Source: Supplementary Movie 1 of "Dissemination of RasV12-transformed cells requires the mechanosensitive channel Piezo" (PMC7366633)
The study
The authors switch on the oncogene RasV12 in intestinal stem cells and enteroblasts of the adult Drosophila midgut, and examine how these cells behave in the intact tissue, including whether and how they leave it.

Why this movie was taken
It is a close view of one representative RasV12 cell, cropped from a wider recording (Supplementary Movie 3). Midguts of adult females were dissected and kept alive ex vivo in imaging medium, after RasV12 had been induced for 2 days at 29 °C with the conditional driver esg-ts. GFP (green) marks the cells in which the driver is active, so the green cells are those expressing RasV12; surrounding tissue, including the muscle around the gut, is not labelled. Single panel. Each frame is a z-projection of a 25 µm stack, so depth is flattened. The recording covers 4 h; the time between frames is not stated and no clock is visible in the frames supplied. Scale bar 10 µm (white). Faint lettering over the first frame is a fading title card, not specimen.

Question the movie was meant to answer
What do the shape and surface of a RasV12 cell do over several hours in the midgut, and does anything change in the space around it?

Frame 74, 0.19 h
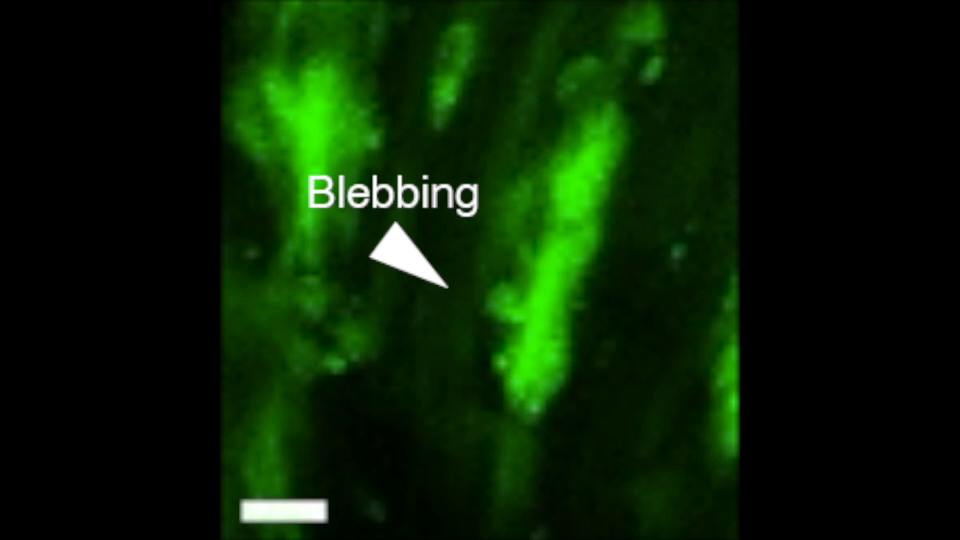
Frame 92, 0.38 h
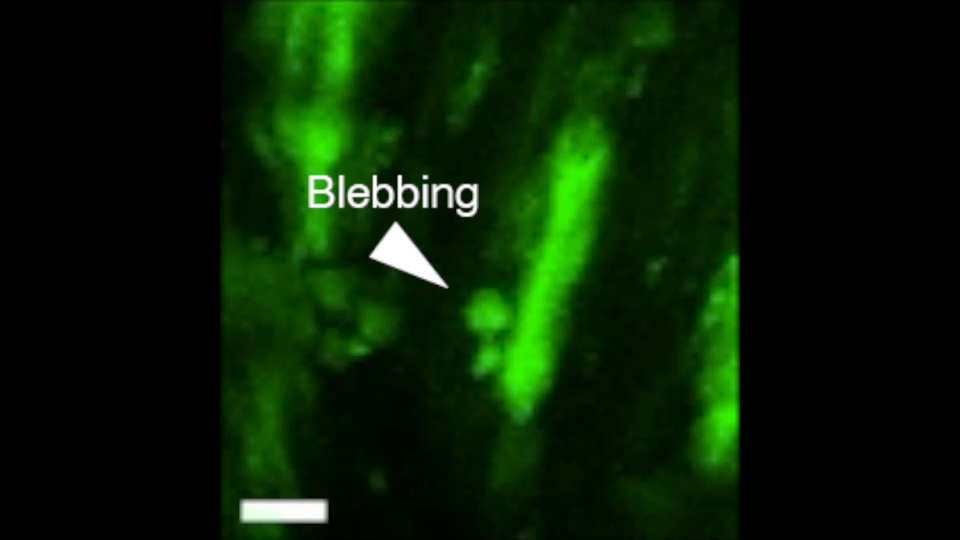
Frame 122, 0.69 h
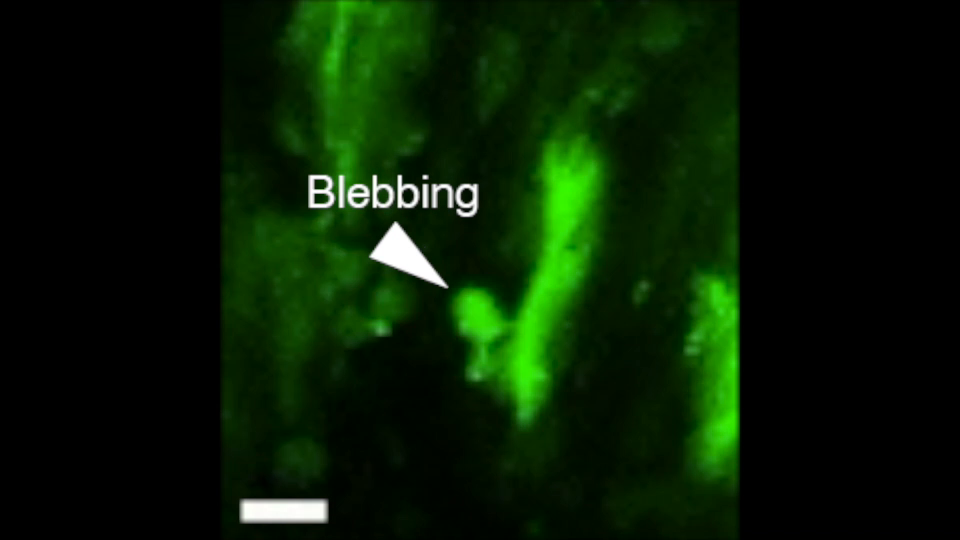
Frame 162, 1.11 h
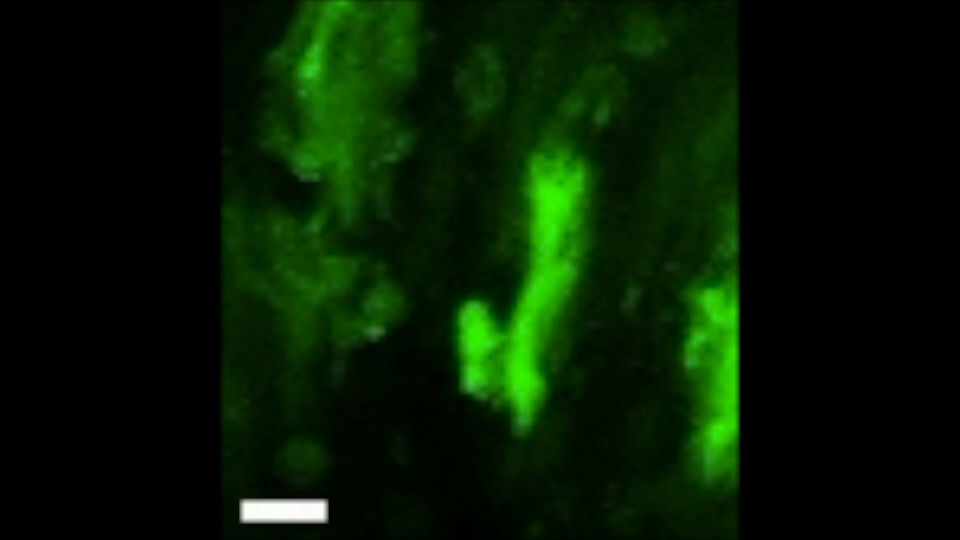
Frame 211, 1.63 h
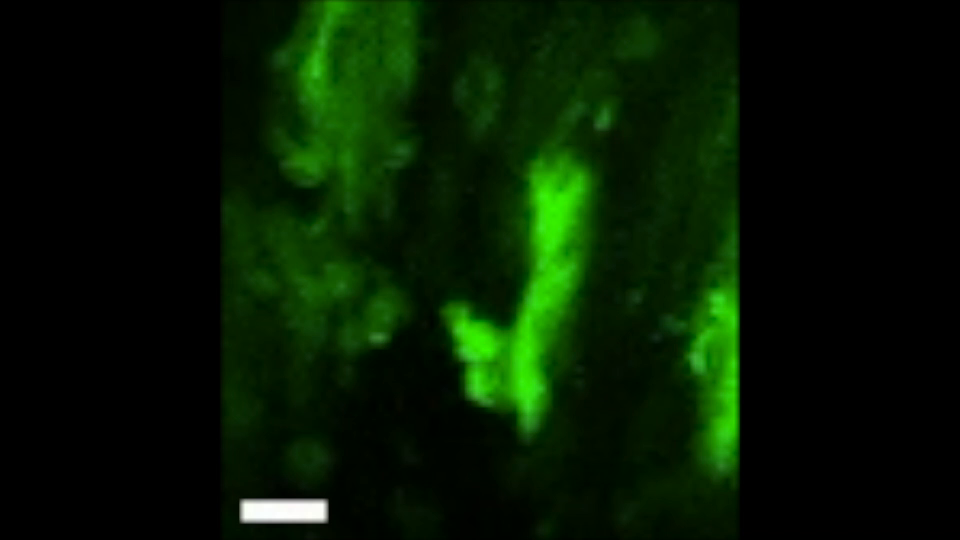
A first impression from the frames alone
One patch of the cell surface is a fixed blebbing and shedding site for about three hours. Seen: the first bleb, the merged lobe, its repeated tip swellings and the large release all arise on the same side and the same lower portion, while the opposite flank stays almost smooth. The first bleb also lasts far longer than classical blebs. Inference: a stable weak patch in the cortex or its membrane attachment, or a local gap in the basement membrane or in neighbour contact, may set the site. If external, tissue architecture rather than oncogene level decides where a cell sheds.

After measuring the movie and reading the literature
One lasting lobe makes most visible buds
In one fly-gut cell carrying a cancer-causing Ras gene, about five of six budding episodes seen by eye over four hours grew from a single lobe that stayed attached to one side of the cell; what holds the lobe there was not tested.

What could not be tested comes first. The proposed causes, a weak cortical patch or a gap in the matrix, need labels for matrix, muscle and cortex and the original z-stack. None is available, so the cause stays open. Everything below concerns one cell.

The cell is a bright rod in the wall of a dissected RasV12 midgut. Blebbing begins as two bumps on the left flank, which join into one lobe by about 0.9 h. The proximal part of that lobe is still attached at 4.0 h. By eye, five of six budding episodes grow from the lobe's tip; the sixth, the large release near 3.2 h, cannot be traced, because the distal sphere had already disappeared and a dim blob lay beside the body just before. The first reader's 'repeated blebbing at one patch' is thus mostly one long-lived structure, not many new blebs at the same spot.

The lobe lies about 4-18 µm above the lower tip. After 1 h its base stays within about 3 µm of one place on the cell while the cell drifts farther than that. It adds about 3-8 µm to the left outline. The right flank has no lobe, but it is not smooth: there are early spikes, its measured area rises from about 1 to 8-12 µm2, and a dim bulge appears late at upper left. My lobe-area trace is contaminated, reading 55-62 µm2 before any lobe exists, so I use only its later changes.

Why that side? In Movie 3 the cell sits beside a notch of outside space, and the space nearest the left flank is down-left in 12 of 12 and 11 of 12 time points at two thresholds. This fits a basal protrusion seen in profile, as in the paper's Figs. 3 and 7. Several measurements do not help: the lobe points left or up-left; outside space was still 16-19 µm away after blebbing had begun; the left-right difference is about a body width and later shrinks to 1-2 µm. The body turned early on, so projection may contribute.

Two of three RasV12 cells seen are one-sided: this one and Movie 5; the Fig. 4g cell changes at several places. Controls were viewed too coarsely, and an automatic count failed.

The paper shows this cell in Fig. 4a and presumes that vesicles leave where large protrusions form. Restricted bleb zones are known. What is left is a single-cell description of a persistent, budding lobe: modest interest.

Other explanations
Rivals overlap, so the figures do not sum to one.
1. A hole in matrix or muscle holds the lobe's neck (about 30%). For: thin strand early, lasting base, fixed images of muscle rupture under protrusions, laminin loss. Against: two bumps at onset; no label; untested.
2. Weak patch of cortex or membrane attachment (about 15%). For: base keeps its place on the cell. Against: two bumps at onset, and later buds come from the lobe tip, so the cell body does not nucleate repeatedly there. Untested.
3. Projection or rotation makes it look one-sided (about 30%). For: axis turned about 8 degrees over the movie; bright body area fell from 246 to about 150 µm2 in the first half hour; Fig. 4g cell changes at several places; right-flank area also rose. Against: the right silhouette shows no lobe for 4 h.
4. Neighbouring cell or debris (about 5%). Against: grows from bumps on the body and stays connected.
5. Ex vivo damage contributes (about 20%). For: dim blebs build up along the gut edge. Against: the paper finds GFP particles in hemolymph of RasV12 flies.

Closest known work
Nearest, opened: PMC7366633 (source). Same cell; already proposes that vesicles leave from basal protrusions across a breached muscle layer. Left as new: only the description that one lobe persists for nearly 4 h and produces successive buds in one cell.
PMC7588466 (passages opened): E-cadherin confines blebs to the front of zebrafish germ cells; restricted bleb zone, but many transient blebs in migrating cells. It also mentions the long-lived 'stable bleb'.
PMC5532237 (passages opened): cell geometry predicts bleb sites in Dictyostelium; same question, no shedding.
PMC6581915 (passages opened): immune cells use existing holes in basement membrane; external-gap idea, no blebs.
PMC8664939 (passages opened): KRasV12 zebrafish cells extrude basally and pinch off the apical membrane; shedding from the other pole.
Abstracts only, not opened: PMC4328143 (stable-bleb cells), PMC13364714 (leader blebs), PMC4484459 (large oncosomes shed from blebs), PMC10753850 (blebs and vesicles).

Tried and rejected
Automatic particle count outside the gut: it gave 48-66 in RasV12 Movie 3, 94-111 in Raf gof Movie 4, 86-105 in piezo-RNAi Movie 7, and 0 in control Movie 2, where the tissue mask failed. Taken at face value it runs against more vesicles in RasV12; but it counts edge texture and was never shown to find visible vesicles, so it is evidence for neither side. Lobe area as an absolute size: rejected, reads 55-62 µm2 with no lobe present. Left-versus-right extents as first compared: rejected, the left included the body width. Upper base limit before 1 h: clipped. First load failed for memory.

